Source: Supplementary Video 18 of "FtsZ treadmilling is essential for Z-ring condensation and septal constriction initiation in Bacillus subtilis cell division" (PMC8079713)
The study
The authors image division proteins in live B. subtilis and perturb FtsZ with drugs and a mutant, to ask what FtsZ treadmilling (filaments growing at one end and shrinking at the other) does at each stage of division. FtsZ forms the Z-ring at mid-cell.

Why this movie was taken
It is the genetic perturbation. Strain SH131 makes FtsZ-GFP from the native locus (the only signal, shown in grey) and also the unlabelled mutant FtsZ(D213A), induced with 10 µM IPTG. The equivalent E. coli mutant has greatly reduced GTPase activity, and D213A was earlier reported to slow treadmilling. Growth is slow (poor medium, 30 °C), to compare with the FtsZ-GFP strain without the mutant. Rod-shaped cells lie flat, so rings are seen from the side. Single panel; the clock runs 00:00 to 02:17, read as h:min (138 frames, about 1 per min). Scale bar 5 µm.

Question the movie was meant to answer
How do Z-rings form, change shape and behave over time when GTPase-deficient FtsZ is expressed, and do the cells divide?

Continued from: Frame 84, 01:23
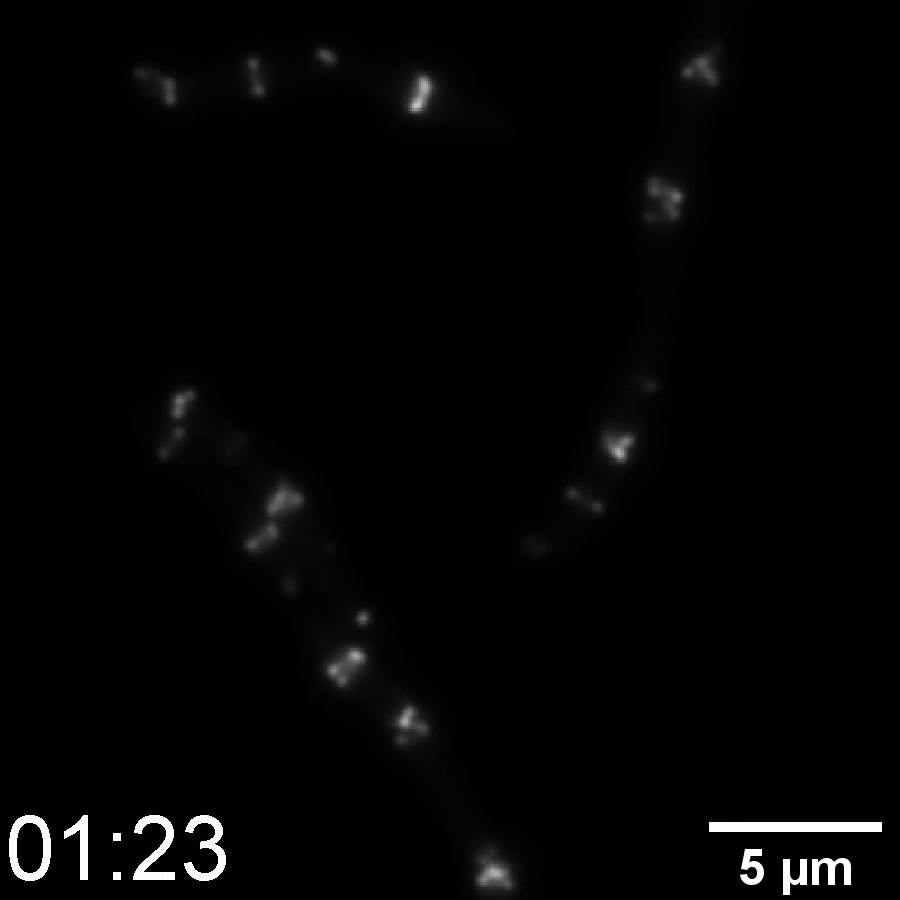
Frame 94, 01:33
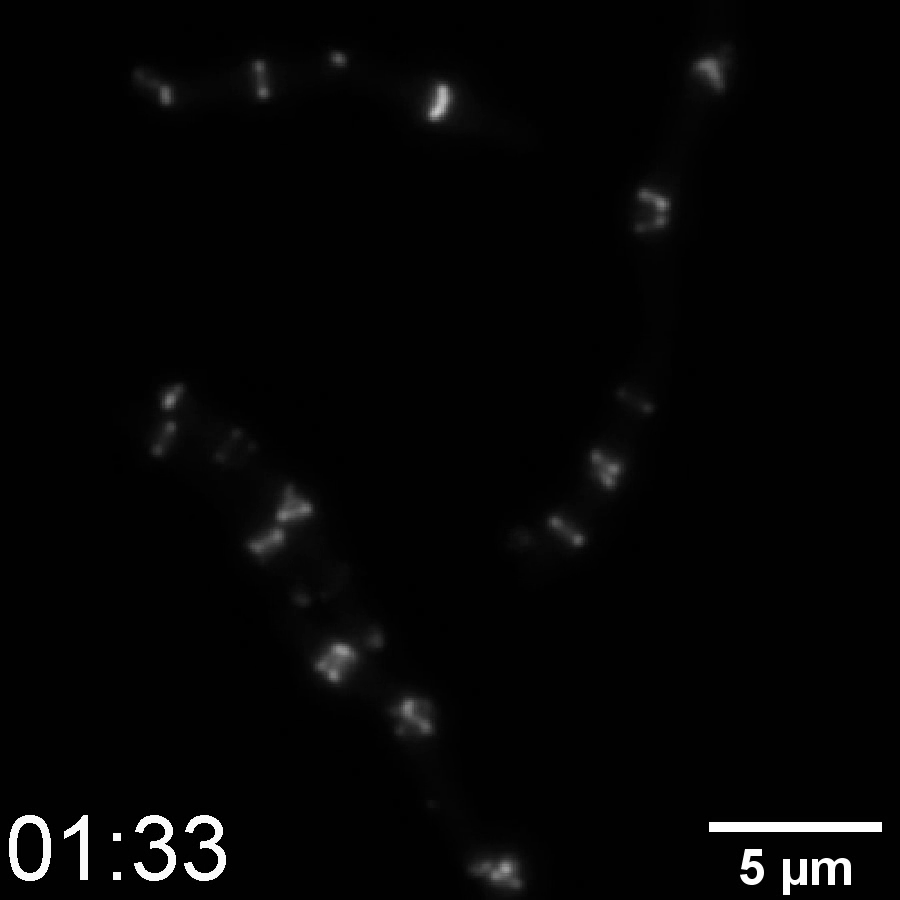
FtsZ is starting a second generation of rings on both sides of older mid-cell assemblies that are still wide. In the right-hand chain, the faint spot above the Y-shaped cluster becomes a dim two-ended band about 0.9 µm across by 01:25, while the younger ring below brightens. Both now lie about 2.1 µm from the cluster. In the lower chain, the triangular cluster sits midway along a cell of about 9 µm, judged from its polar markers; the patch on one side resolves into a spotty band and a new faint patch appears on the other. These are probably quarter positions, opened between segregating chromosomes, although DNA is not labelled. Site selection thus runs ahead of constriction. In a dividing cell without the mutant, flanking bands also form early, but around a ring already narrowing.

The second right-hand ring resolves into two arcs about 0.6 µm apart along the cell axis and narrows from about 0.95 to 0.75 µm across since 01:20. It is probably constricting as a double, incompletely condensed band. The hooked cluster compacts, the second-site remnant blurs and dims, and the separated daughters keep sliding.

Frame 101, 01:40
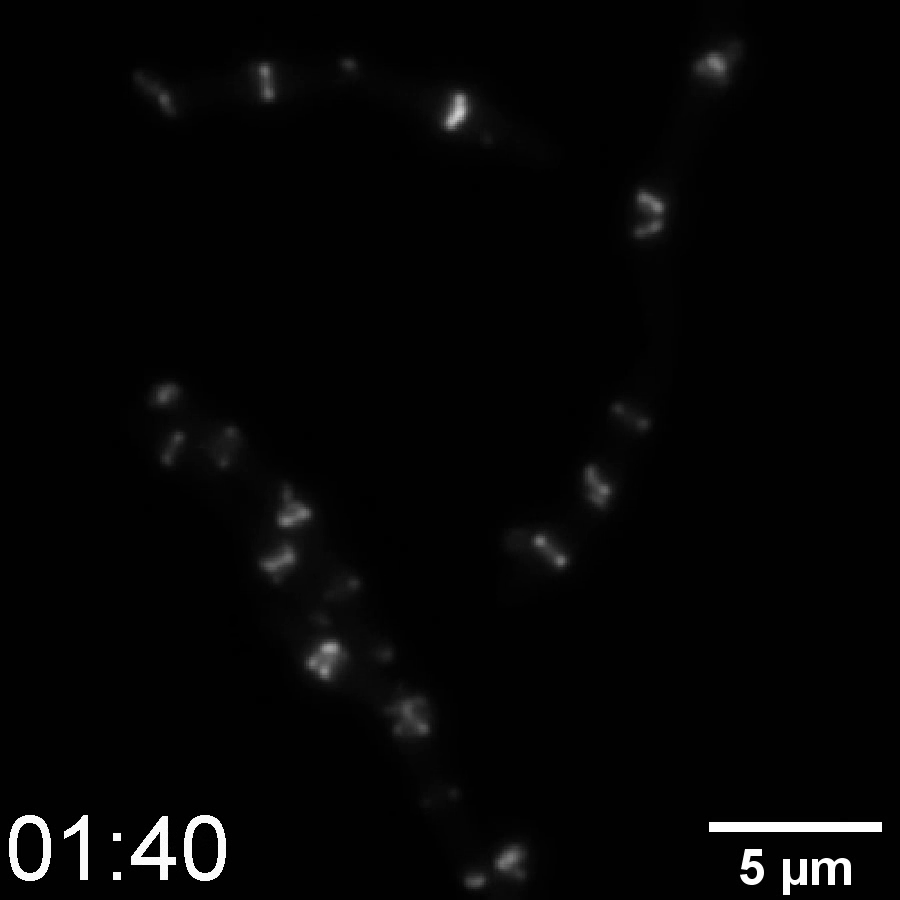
FtsZ keeps founding new rings at regularly spaced sites, and one older, disorganised ring keeps narrowing. In the lower chain, the faint patches on both sides of the triangular cluster draw into dim, two-spot bands, each about 2.6 µm from it, which supports the quarter-position reading. A similar faint band gathers by 01:40 between the X-shaped cluster and the lowest one. In the right-hand chain, the upper flanking band brightens. Site selection and early condensation therefore still work with FtsZ(D213A); these bands may compete with the old clusters for subunits.

The second right-hand ring's two arcs part to about 0.7 µm along the cell axis while shrinking to about 0.7 µm across, as expected if FtsZ is constricting on both faces of one septum. The Y-shaped cluster draws out along the cell axis, and the X-shaped cluster stays splayed.

The lowest cluster splits into two unequal pieces about 1.2 µm apart, across the chain. They may be new poles slipping past each other, or ring fragments; its earlier narrowing favours poles. The first daughters keep sliding, to about 7.9 µm between polar markers, as the outer cell's marker fades.

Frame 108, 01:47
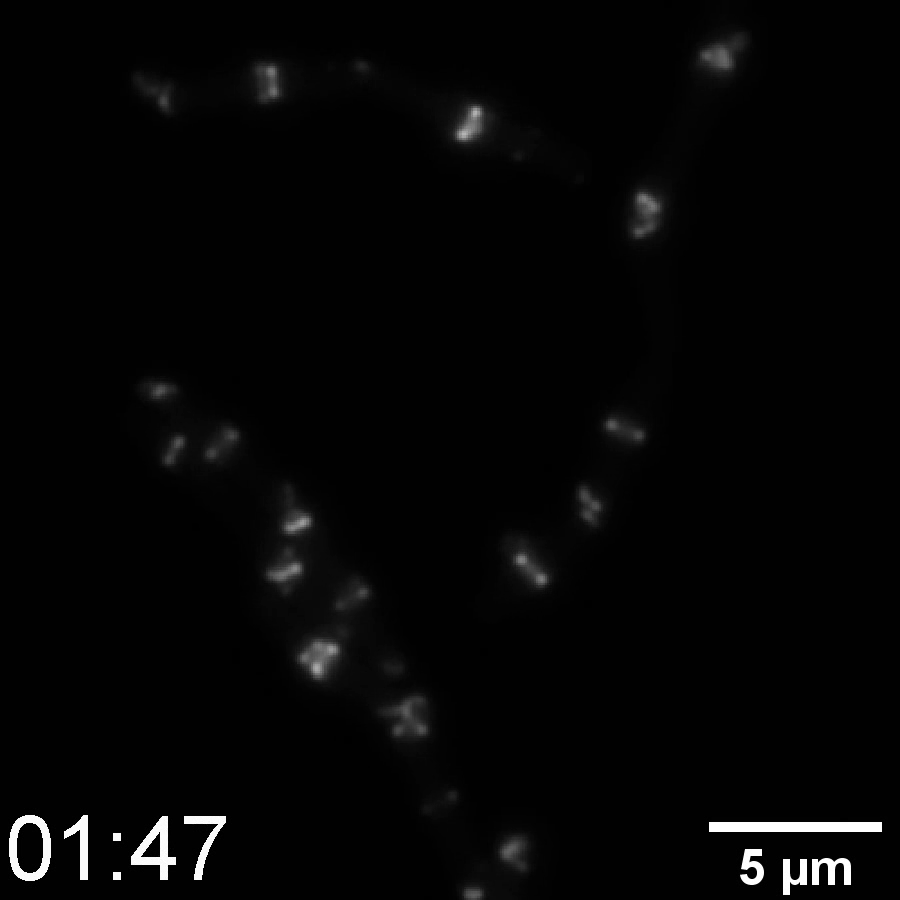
Even disordered FtsZ assemblies now constrict while new rings keep condensing. In the lower chain, the triangular cluster gathers most of its signal into one transverse bar as its stray arm fades, and the bar shortens from about 0.95 to 0.8 µm while growing brighter. That is what constriction, rather than dissolution, should look like. The two quarter-position bands beside it tighten into brighter two-ended bars. Turnover with FtsZ(D213A) is therefore probably slowed rather than abolished. In the right-hand chain, the upper flanking ring brightens. The second ring's arcs part slightly, from about 0.7 to 0.8 µm, while they narrow further to about 0.6 µm across.

Order is also lost elsewhere: an established ring in the upper-left chain broadens into two parallel bands, the X-shaped cluster extends an arm, and its neighbour stays a multi-spot patch.

The two lowest pieces move in opposite directions, from about 1.2 to 1.6 µm apart, favouring poles of separated daughters over ring fragments. If so, disordered FtsZ did not prevent division there. Both right-hand flanking rings also move slightly farther from the Y-shaped cluster, so that cell keeps elongating as the cluster resolves into two short, slanted bars.

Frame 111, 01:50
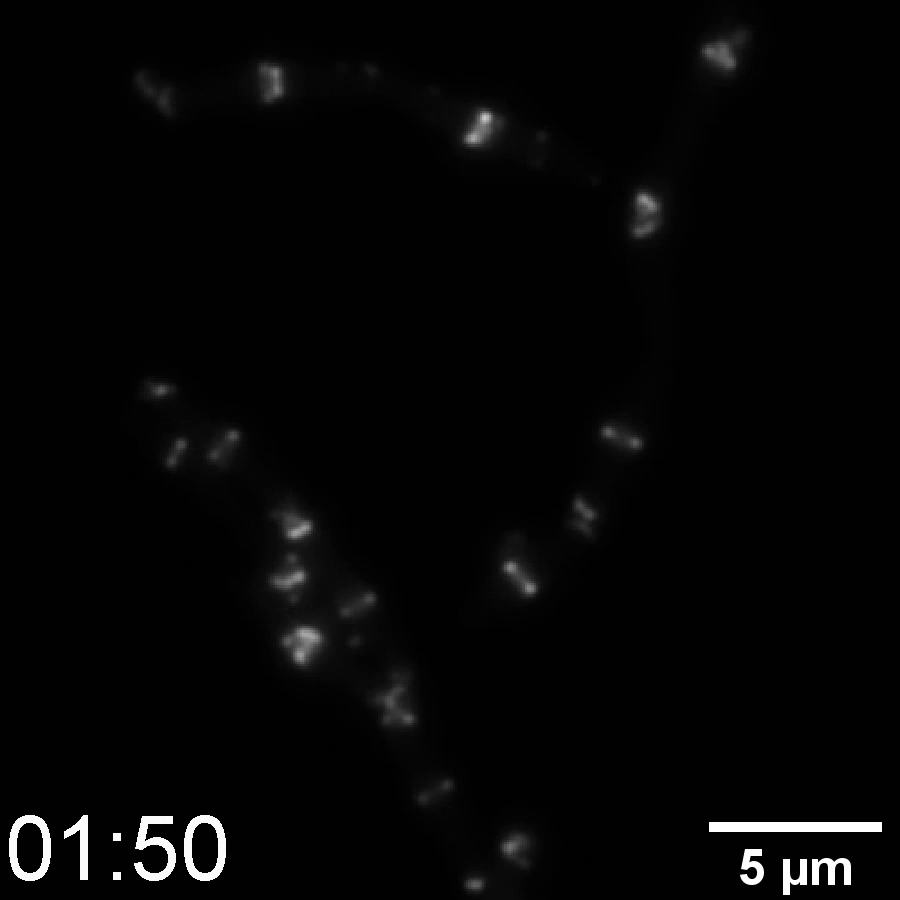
The daughters of the second division in the lower chain now slide quickly past each other, confirming that this septum closed despite FtsZ(D213A). The polar remnant moves from about 2.1 to 3.0 µm from the multi-spot cluster, while that cluster and the X-shaped one stay 3.1-3.2 µm apart and travel together. The remnant therefore belongs to the neighbouring cell, and its arrival beside the X only looks like a new arm.

New rings mature while old ones rearrange. The faint band below the X sharpens into a two-ended ring about 0.8 µm across. The multi-spot cluster gathers its inner spots into a bright cap. The triangular cluster's stray arm reappears beside its bar, so the sorting is only partial, but the bar itself keeps shortening, to about 0.7 µm.

In the right-hand chain, the Y-shaped cluster dims into two short, oblique bundles between brighter flanking rings. It may be losing subunits to them, or the bundles may lie on either side of a closing septum. The bright upper-left ring stays about 0.8 µm wide as spacing in its chain grows. Elongation and constriction of loosely organised rings thus proceed together.

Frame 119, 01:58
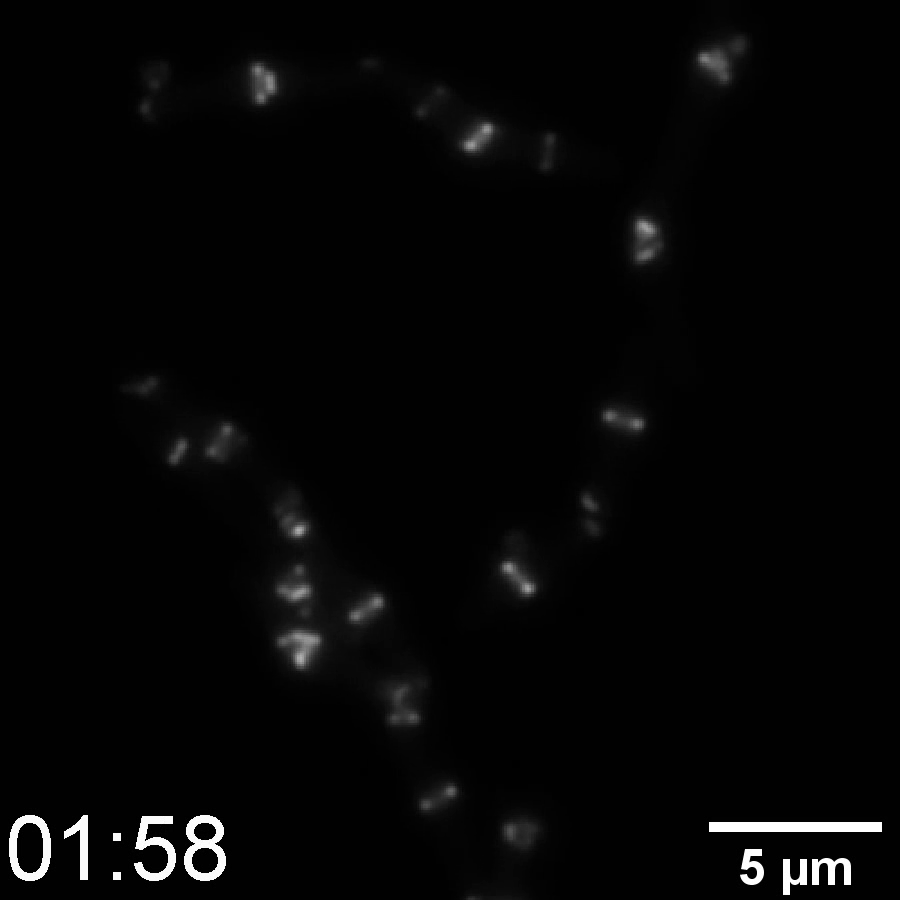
Two older, disorganised assemblies now look like finishing divisions. In the lower chain, the triangular cluster's bar shrinks from about 0.7 to 0.45 µm and ends as one bright spot with faint fragments. Its peak stays bright throughout, so it is probably constricting rather than dissolving. In the right-hand chain, the Y-shaped cluster fades to two spots strung along the cell axis while the rings beside it brighten and move from 5.0 to 5.5 µm apart. In wild-type cells, FtsZ leaves new poles as mid-cell rings mature (PMC7078482), so this may be the same transfer; bleaching alone would not brighten the neighbours.

The long gap in the right-hand chain proves to hold a closed septum. From about 01:51 the two cells meeting there kink and slide past each other, bringing the rings on either side from about 6.6 to 5.4 µm apart. The gap was therefore never one undivided cell.

In the upper-left chain, faint patches on both sides of the bright ring draw into two-spot bands about 1.7 and 2.0 µm away, while that older ring stays about 0.8 µm wide. The X-shaped cluster dims while the ring below it brightens. The two lowest pieces slide to at least 2.2 µm apart, strengthening the case for separated daughters.

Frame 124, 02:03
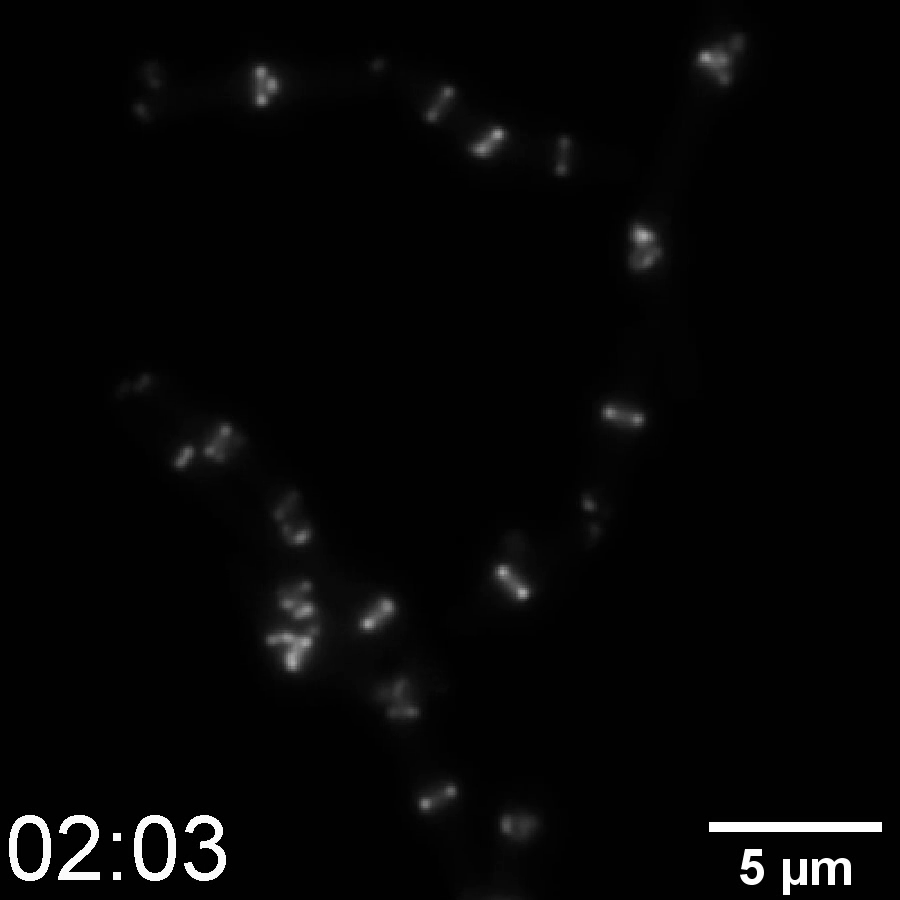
The younger rings flanking a still-wide mid-cell ring are maturing, while another ring constricts and a finished one releases its FtsZ. In the upper-left chain, the faint bands beside the old ring sharpen into brighter two-ended rings and move from about 3.6 to 3.9 µm apart as the cell elongates, while the older ring stays near 0.8 µm wide. FtsZ(D213A) therefore still permits rapid condensation.

In the lower chain's outer cell, the ring beside its sliding neighbour has shortened from about 1.0 µm at 01:40 to 0.7 µm while brightening, so it is constricting, though rotation during sliding could contribute.

The triangular cluster's bright spot loosens into a dimmer hook, much as the first lower-chain ring opened after reaching a point, so FtsZ is probably leaving a closed or nearly closed septum. The Y-shaped cluster shrinks to two faint spots between bright rings, supporting subunit transfer. The multi-spot cluster stays splayed, its cap slanting, as the cluster above it comes from about 1.8 to 1.4 µm away; this probably reflects sliding cells rather than FtsZ assemblies merging. The two cells in the right-hand gap also keep sliding.

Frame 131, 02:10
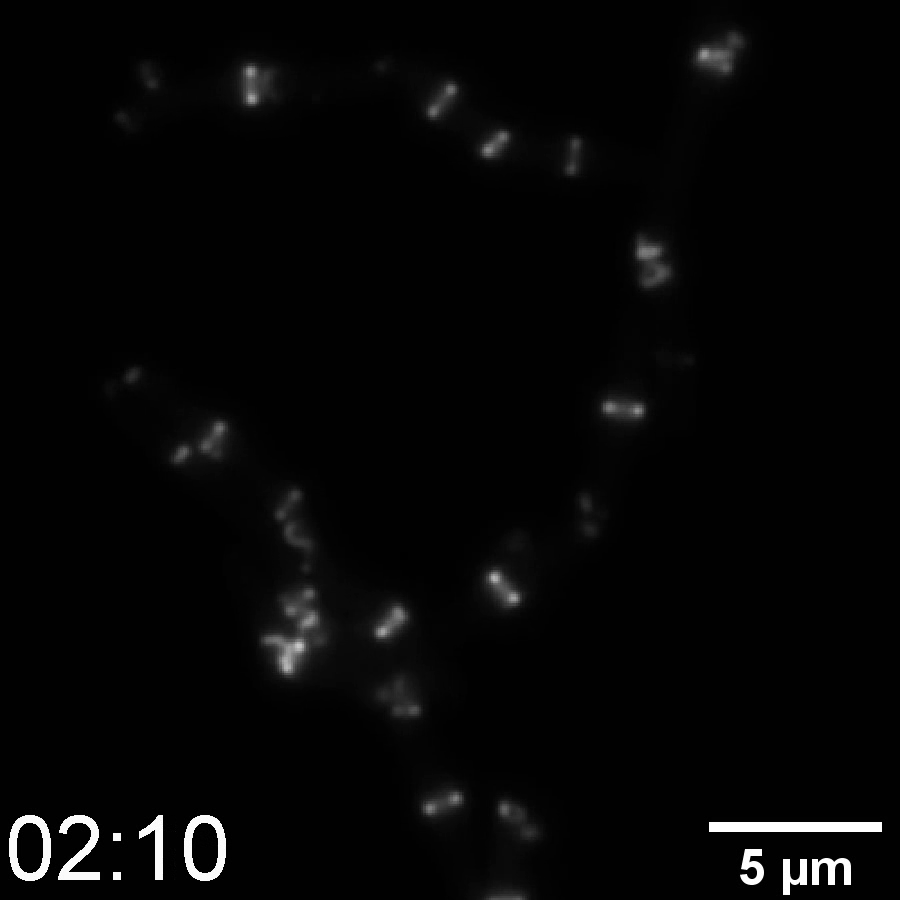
FtsZ is sorting some disordered rings into cleaner ones, so FtsZ(D213A) appears to slow rearrangement rather than freeze it. In the upper-left chain, the three-spot ring nearest the splayed end cluster becomes a crisp bar about 0.8 µm across by 02:08, leaving a faint cloud to one side. The older mid-cell ring there finally narrows slightly, from about 0.75 to 0.65 µm, while its flanking rings reach about 4.1 µm apart. This may be early constriction after a long delay. The constricting ring in the lower chain's outer cell shortens further, from about 0.7 to 0.6 µm.

Elsewhere disorder persists. In the lower chain, the triangular cluster's remnant forms a short bar with a curved strand trailing along the cell axis, perhaps FtsZ reassembling at new poles. The younger ring below it stays splayed into several spots, so rapid condensation does not guarantee a stable ring.

In the right-hand chain, the second ring's two arcs separate more clearly, and a faint band appears about 2.9 µm away in the same cell, probably a new assembly flanking an old site. The cells beyond it slide on, bringing the next ring from about 5.1 to 4.4 µm away. The rings flanking the Y remnant reach about 6.2 µm apart, so elongation continues.

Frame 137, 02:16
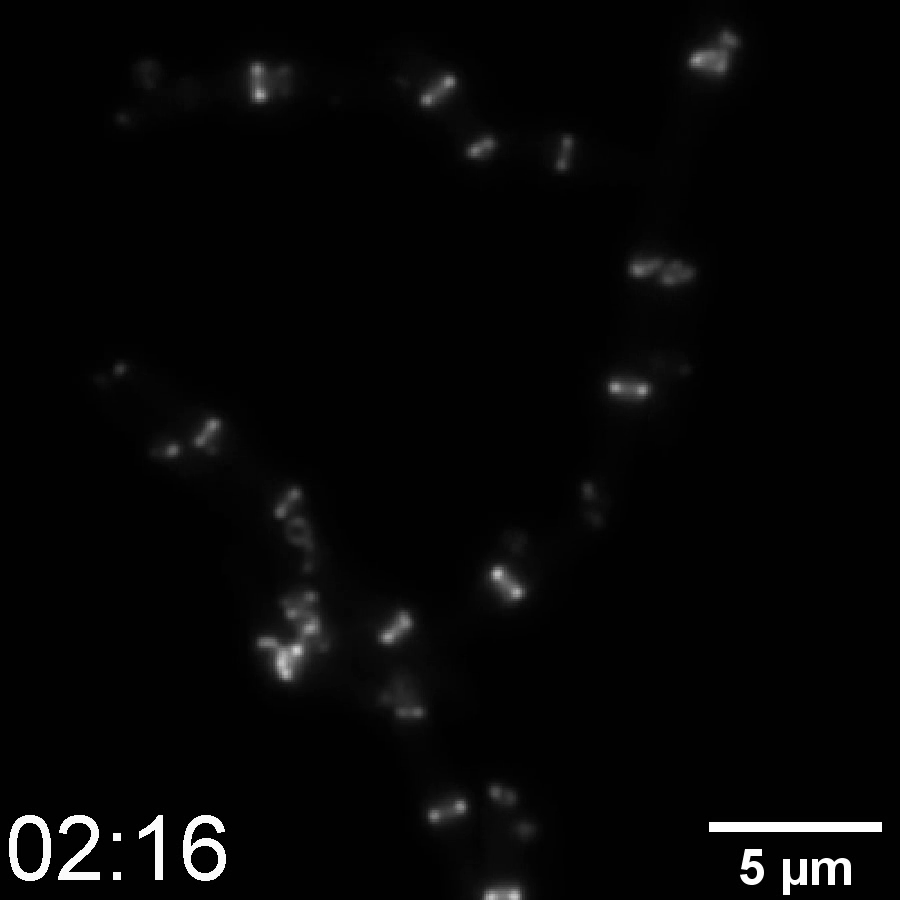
Despite FtsZ(D213A), late division continues, and the right-hand chain's second "ring" probably now sits at two separated poles. Its two FtsZ clusters, stacked along the cell axis at 02:10, swing side by side mostly after 02:13, ending about 1 µm apart. The pair had already narrowed together, and the lower one looks like a small hollow ring seen nearly end-on. They therefore probably mark the two faces of a finished septum that has given way like a hinge, although buckling at an unfinished septum remains possible. The ring below also comes about 0.8 µm closer, but mainly because the next cell keeps sliding past in the gap between them.

Two other rings constrict. In the lower chain's outer cell, the shortening ring nears a point and begins to fade. The older mid-cell ring in the upper-left chain narrows from about 0.65 to 0.6 µm while the cell bends more sharply there; the rings on either side remain intact.

Disordered FtsZ still rearranges: the triangular cluster's trailing strand curls into a small loop beside its bar, while the bright X-shaped and multi-spot clusters barely change. The rings flanking the Y remnant reach about 6.6 µm apart. The mutant strain thus shows disturbed rings and some delayed divisions without losing division.

